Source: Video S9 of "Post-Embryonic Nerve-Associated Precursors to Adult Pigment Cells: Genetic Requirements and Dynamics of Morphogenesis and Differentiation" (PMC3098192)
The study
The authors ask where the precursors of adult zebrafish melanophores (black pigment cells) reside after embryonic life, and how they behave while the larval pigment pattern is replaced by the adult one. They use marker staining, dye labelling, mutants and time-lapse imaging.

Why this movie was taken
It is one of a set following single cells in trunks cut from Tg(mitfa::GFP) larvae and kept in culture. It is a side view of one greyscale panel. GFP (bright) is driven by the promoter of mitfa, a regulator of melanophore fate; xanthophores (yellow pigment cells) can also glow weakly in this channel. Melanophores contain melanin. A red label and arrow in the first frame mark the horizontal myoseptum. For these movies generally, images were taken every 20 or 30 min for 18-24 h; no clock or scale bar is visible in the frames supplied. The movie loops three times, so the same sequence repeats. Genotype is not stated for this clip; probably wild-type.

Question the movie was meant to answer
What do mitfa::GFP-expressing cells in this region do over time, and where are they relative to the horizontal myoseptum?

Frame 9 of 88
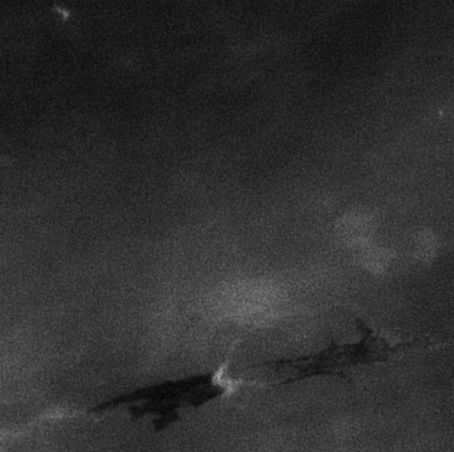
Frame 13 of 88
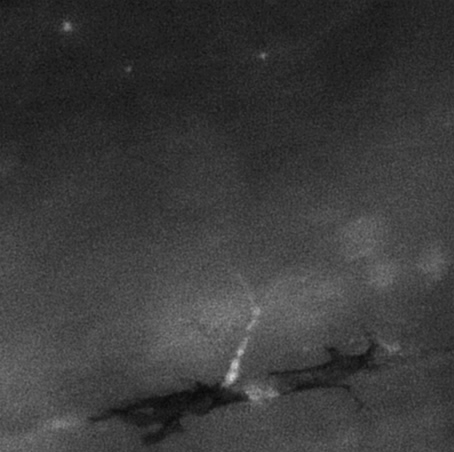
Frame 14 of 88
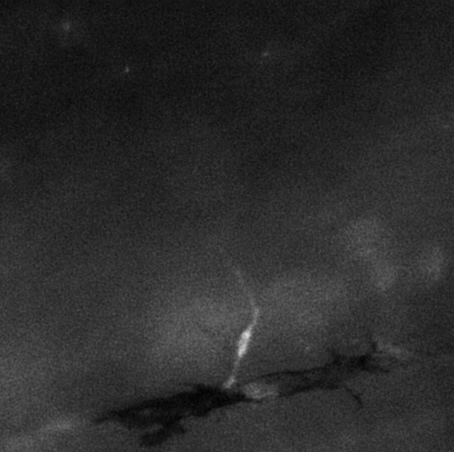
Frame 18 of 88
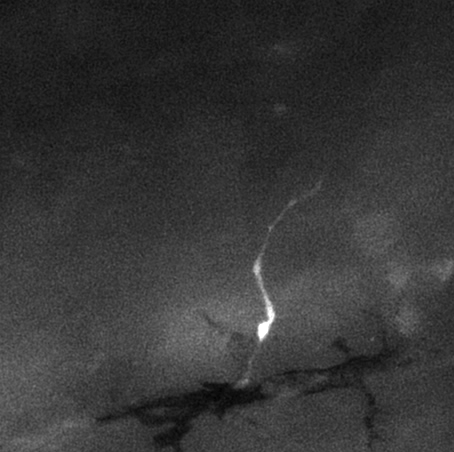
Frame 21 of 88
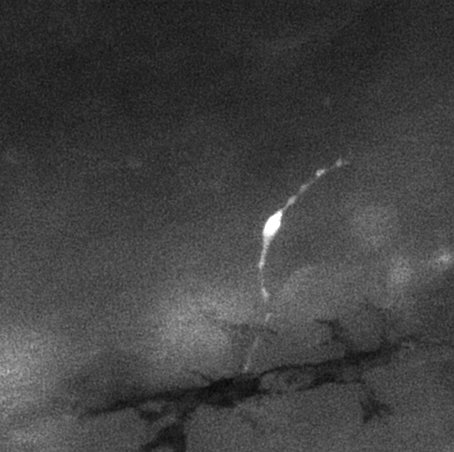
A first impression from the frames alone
The fading septal GFP patch and the later ventral GFP-positive cell could be the same cell, leaving on the opposite side. Seen: a GFP patch beside the emerging cell fades at frames 13-18. From about frames 27-29 a GFP streak appears just ventral to the septum at nearly the same position along it, and it becomes a bright body by frames 33-34. The notes treat the patch as part of the migrating cell or as masked by melanin, and treat the ventral cell separately. Inference: the patch may be a second cell that dropped out of focus or under melanin and reappeared ventrally, so neighbouring precursors would leave in opposite directions. The roughly nine-frame gap, masking and a focus change leave this unproven, and the fading patch also fits cytoplasm moving into the first cell.

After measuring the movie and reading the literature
Septal glow drifts away; ventral cell emerges elsewhere
In one fish clip, a glowing patch beside a migrating pigment-cell precursor slides along the muscle boundary between the dark edges of a neighbouring black cell and fades, so it is probably, though not certainly, a different cell from the one seen below the boundary hours later.

What cannot be tested comes first: with one projection, no nuclei and no photoconversion, neither object can be identified or followed under melanin. Everything below rests on one patch and one ventral cell in one clip of 27 time points.

Adult zebrafish melanophores arise from nerve-associated precursors, some entering the skin at the horizontal myoseptum. In Video S9 one such cell climbs dorsally from between two septal melanophores. The first reader saw a GFP patch beside it fade and a GFP-positive cell later appear ventrally, and asked if they are one cell.

Both objects are real. The patch stands 25-55 grey levels above the myotome at frames 10-16 and is lost by about frame 20. The ventral cell is detected from frame 29 and in 0 of 11 frames before that. The detector finds an added 30-level streak in 11 of 11 frames but a 10-level one in only 2, so a dim cell could have been there.

The link is not supported. The patch slides right: signal appears further along the septum, between the right melanophore's dark rims, at frames 15-16, while the melanophores themselves move only about 1-4.5 px. The ventral tail points under the left melanophore's tip, at least about 50 px from the patch's last main position. No bright body sits in the gap when the melanin parts at frames 32-34. The patch is probably a separate GFP-positive cell along the septum or lateral line nerve, where the paper shows rows of such cells; residual melanophore GFP is possible but fits the movement less well.

Evidence against me: the patch began at the exit point, and in S13 a GFP cell waits against a septal melanophore for some 14 frames and then leaves ventrally. That cell stayed visible, unlike the patch, and the larva is an erbb3b mutant, but it shows the proposed route exists. The single-cell link keeps about 15%.

A second, blurred dorsal streak appears with the ventral cell, and both axes run to the same melanophore tip. They may be two cells, or one crossing behind, as a bright process does in S7. A melanin-sharpness test shows no clear focus step but is insensitive.

The paper's legend names one emerging cell. Its figures and movies already contain dorsal and ventral exits from the septum, and its counts pool them. What is left as new is repeated, two-sided use of one exit point: one site, unproven. Interest is low.

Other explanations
1) Patch = ventral cell, hidden about 9 frames (about 15%). For: same starting point; masking; the S13 precedent. Against: last seen moving away; at least about 50 px from where the ventral axis meets the septum; no return signal; empty gap at frames 32-34. Not excluded.
2) Patch is trailing cytoplasm of the first dorsal cell (about 10%). For: continuous at frame 9; that cell brightens over frames 13-17 while the patch dims. Against: separate from frame 10; its late signal is gained away from that cell's base.
3) Ventral cell and second dorsal streak are two ends of one cell, or sisters, crossing behind the left melanophore (about 35%; compatible with the best reading). For: onset within frames 27-29, overlapping axes; a bright beaded process crosses a melanophore in S7. Against: never seen joined in S9; different blur.
4) Ventral cell present from the start but out of focus (about 25%; compatible). Edge sharpness of both melanophores shows no clear step at frames 26-29 (L 3.84, 4.07, 3.90, 3.76; R 3.69, 3.85, 3.93, 3.73), which is against a large focus change. But the measure tracks image noise (2.7-3.0) and was not shown to detect a small one, so this stays open.
5) Compression, splice or display artefact: rejected; the objects persist over many distinct frames.

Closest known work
PMC3098192 (source, opened) is the nearest: precursors leaving at the horizontal myoseptum dorsally (S7, S9) and ventrally (Fig 7C, S13), mitfa::GFP+ cells lined up on the lateral line nerve, residual GFP in melanophores. Left as new: only the possible use of one exit point more than once and on both sides, in 1 clip, unproven.
PMC3098193 (opened): perspective; precursors move into the skin, no exit direction in the passages returned.
PMC6392274 (opened): Erb-dependent progenitors, ednraa; no paired exits in the passages returned.
PMC3420941 (opened): Igsf11 and melanophore migration; nothing on septal exit in the passage returned.
PMC4853480, PMC2699538, PMC10139689: search results only, not opened.

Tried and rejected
Loop check: frames 35-88 repeat. Drift and melanophore motion: too small to explain the patch's shift. First fixed-box maxima overlapped between objects, so axis profiles and line fits were used instead. Patch centroids after frame 16 are contaminated by the first cell's tail and not used. Injection test: detector weak below about 20 levels. Focus test: no clear step, but insensitive. Earlier preference for residual melanophore GFP downgraded, because patch and melanophore outline do not move together. S13 re-examined in close-up and found to give a precedent against my reading. S5 now inspected: septal GFP between melanophores, too small to follow single exits. S16 too low in magnification for a masking test.

